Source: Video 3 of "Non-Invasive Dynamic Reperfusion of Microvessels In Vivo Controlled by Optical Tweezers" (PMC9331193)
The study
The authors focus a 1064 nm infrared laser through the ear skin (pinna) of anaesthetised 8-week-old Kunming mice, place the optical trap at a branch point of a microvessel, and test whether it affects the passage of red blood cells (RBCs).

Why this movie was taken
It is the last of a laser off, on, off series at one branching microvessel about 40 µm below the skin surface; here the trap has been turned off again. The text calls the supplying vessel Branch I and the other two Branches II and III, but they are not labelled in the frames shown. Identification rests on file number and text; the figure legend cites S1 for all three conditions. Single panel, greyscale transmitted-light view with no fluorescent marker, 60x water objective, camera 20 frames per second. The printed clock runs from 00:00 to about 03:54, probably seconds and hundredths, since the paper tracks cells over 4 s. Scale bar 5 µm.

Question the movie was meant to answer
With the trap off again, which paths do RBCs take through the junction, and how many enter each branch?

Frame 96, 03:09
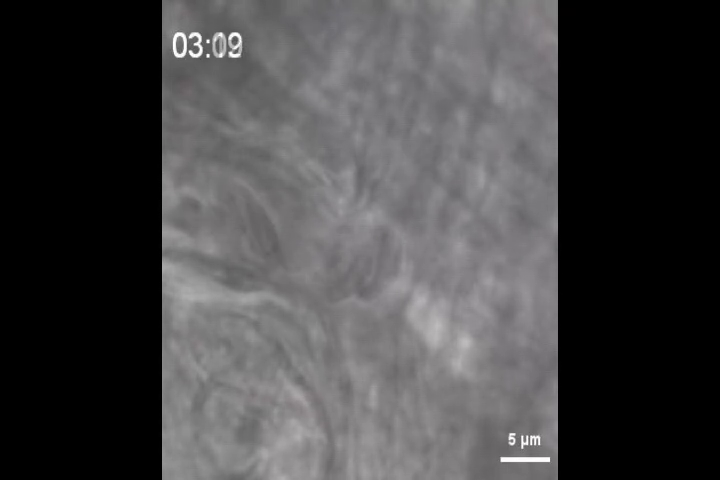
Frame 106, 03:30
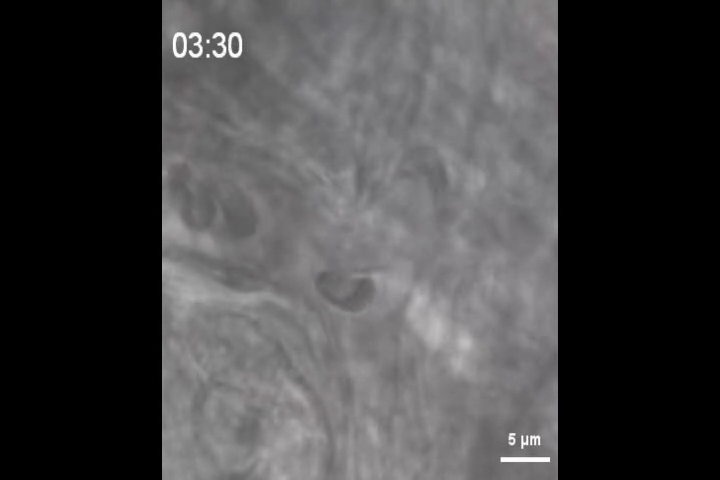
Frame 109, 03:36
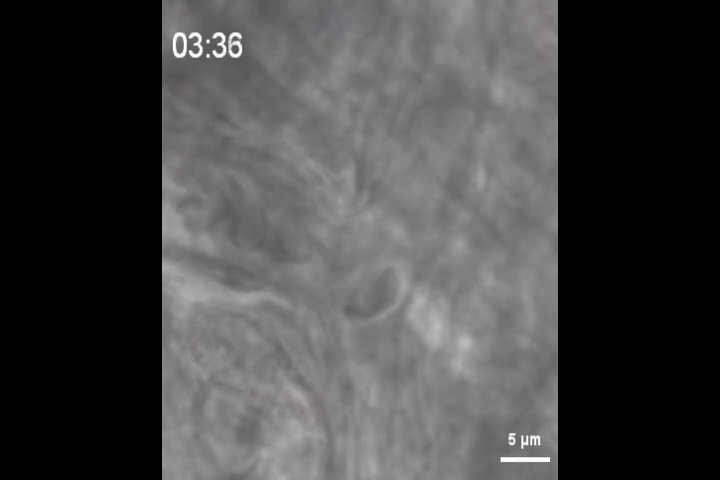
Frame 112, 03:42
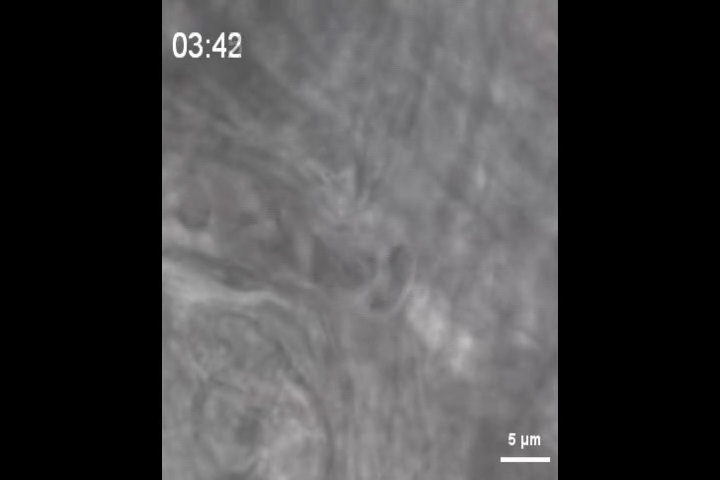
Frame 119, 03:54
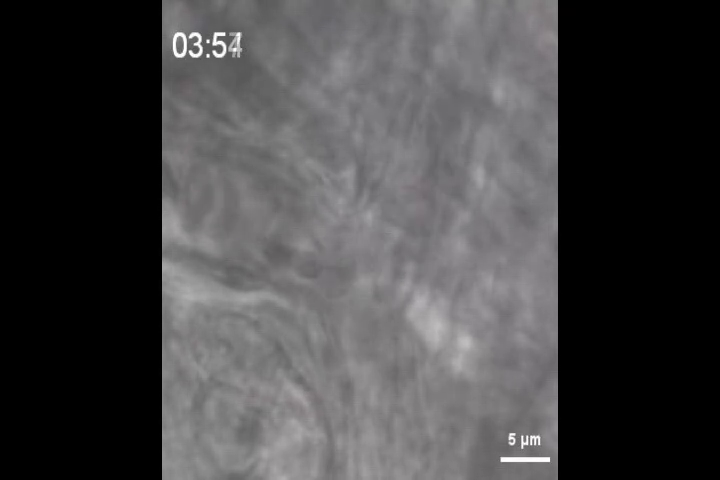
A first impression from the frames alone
A lingering red cell leaves only when the next cell reaches it, so follower contact may end lingering. Seen: the cupped cell creeps at about 0.03 mm/s from about 03:27, turns, and narrows into a crescent. At 03:42 a wedge-shaped follower almost touches it, and by 03:48 a blunt-headed, thin-tailed body lies in the upper branch, near 0.08 mm/s. The first lingering body (frames 1-7) shows a similar order: it creeps at about 0.01 mm/s until a rounded cell spreads beside it at 00:09-00:12, then it hooks and goes. Established: red cells can linger near a dividing wall where flow is slow. Inference: the arriving cell, or the plasma squeezed ahead of it, may tip the lingering cell across the separating streamline into the faster outlet. Lingering would then clear itself whenever supply is dense. With only two cases, coincidence is possible because followers arrive often.

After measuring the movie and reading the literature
Too few lingering red cells to blame followers
Two red blood cells creeping past a quiet side branch of a mouse capillary did move off as the next cell closed in, but followers are almost always close behind here and one briefly slowed cell left with nothing near it, so these movies cannot show that the follower releases the lingering cell.

The decisive test cannot be run: it needs many lingering cells with shuffled follower arrivals, and this movie holds two. What follows is therefore a limit on the claim and not a refutation.

Red cells arrive from Branch I and nearly all turn up Branch II; Branch III is almost unperfused. Two cells creep past its mouth. The first moves at about 0.01 mm/s at frames 1-4 and the focal one at 0.014-0.026 mm/s at frames 106-109. Both speed up as a follower closes, the focal cell to about 0.03 mm/s when the gap falls from over 6 to under 2 um. So 2 of 2 show the order the first reader described. Neither is stopped beforehand.

Two corrections matter. The clock counts sixtieths of a second, and conversion from 20 to 30 frames per second produced a 15-frame rhythm; both sudden departures fall on its largest step. The departing body is also unclear: several overlap at frames 113-115 and one remains at the lip at 117-119. A track in Fig 2F probably shows this cell leaving by Branch II, but tracks carry no frame numbers.

Three facts keep the order from meaning cause. First, outside the two events the approach is occupied in 80% of frames and an arrival follows within 4 frames in 99%, so two such sequences are expected by chance. Second, one of three slowed cells drops to about 0.03 mm/s at frames 77-79 and leaves with the next cell 8-11 um behind. It slowed for only one clock step, so it weighs against the strict "only when reached" and not heavily. Third, judged by eye, three bodies passed or reached by a cell went down Branch III instead (two in Video 1, one in the main movie), and two of these are thin bodies that may not be red cells. No clean release into Branch II was found in Video 1, the only other testable movie.

I prefer slow passage near the dividing point with incidental followers (65%), but this cause is inferred because plasma flow was not measured. Help from the follower stays open (25%).

All text and six figures of the paper were read; only Fig 2 shows this experiment. It plots the paths and the text does not discuss lingering without the trap. Lingering governed by cell-cell and cell-wall contact is already described in PMC11480766, including neighbours shifting lingering cells across the separation line. Whether follower arrival shortens the stay was not tested in the passages I read, and cannot be tested here.

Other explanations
1. The follower, or plasma pushed ahead of it, helps the lingerer out. For: 2 of 2 sustained lingerers speed up as the gap closes. Against: 1 brief slow cell left without contact; three bodies went into Branch III after a pass; chance arrival is near certain. About 25%. The strict form, leaving only on contact, is less likely, about 5% within this. 
2. A shared rise in flow speeds both cells. For: cells arrive in clumps. Against: the apparent rhythm is video conversion; true flow was not measured. About 10%. 
3. Mistaken identity, a separate question from cause: the body leaving at f115 is an overtaking follower. For: overlap at f113-119. Against: one low orange track in Fig 2F turns near (20-22, 25) um and leaves by Branch II, and is probably this cell; tracks have no frame numbers. About 35%. 
4. Noise: excluded for the creeping cells, visible in raw and subtracted frames.

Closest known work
PMC11480766 (opened; microfluidic bifurcation, rabbit cells) is nearest. Same: lingering cells near the separation surface interact with the wall and other cells before entering a daughter vessel; the process is said to be dominated by cell-cell and cell-wall interactions; 32.6% of lingering cells cross the separation line against 1.2% of others, and a neighbour pushing or pulling them is suggested; 76.9% of lingering events occur in high-haematocrit phases (this concerns occurrence, not duration). Differs: less confined, equal flow split, and no test of residence time against follower gap in the passages read. Left as new: only that specific timing question, which this movie cannot answer. 
PMC13351919 (opened at keyword passages; hamster in vivo, cell rigidity), PMC4735796 (simulation) and PMC9680457 (simulated lingering time): nothing on follower release in the passages read. 
Barber, Kihm, Rashidi, and Balogh and Bagchi are known only as cited in PMC11480766.

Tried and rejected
Frame-step speeds from a check (30 steps per second) mix real motion with conversion cadence; replaced by clock-time speeds. My earlier statement that the focal cell was already turning before the follower came near is withdrawn for its centroid path: its speed-up and small rise coincide with the closing gap. My use of the f31-36 cell as a counterexample is withdrawn. The first lingerer's gaps are threshold-dependent and unreliable. In a check the first point of the f76 cell at threshold 6 was a wrong component, so its 0.098 mm/s is ignored; the f46 and f91 comparison cells were too threshold-dependent to use. Kymographs merge in crowding. Segmentation fails at contact and in Video 1, so those outcomes are by eye. Drift: most sampled offsets within 0.5 px, largest 1.5 px. The first approach-window test could include the lingerer; redone. Video 4: a trapped cell is held from about f170 to f270, is not freed when another cell reaches the trap at f257-262, and lets go at about f270-273 with a cell nearby; laser force makes it no test either way. Video 2: trap on.

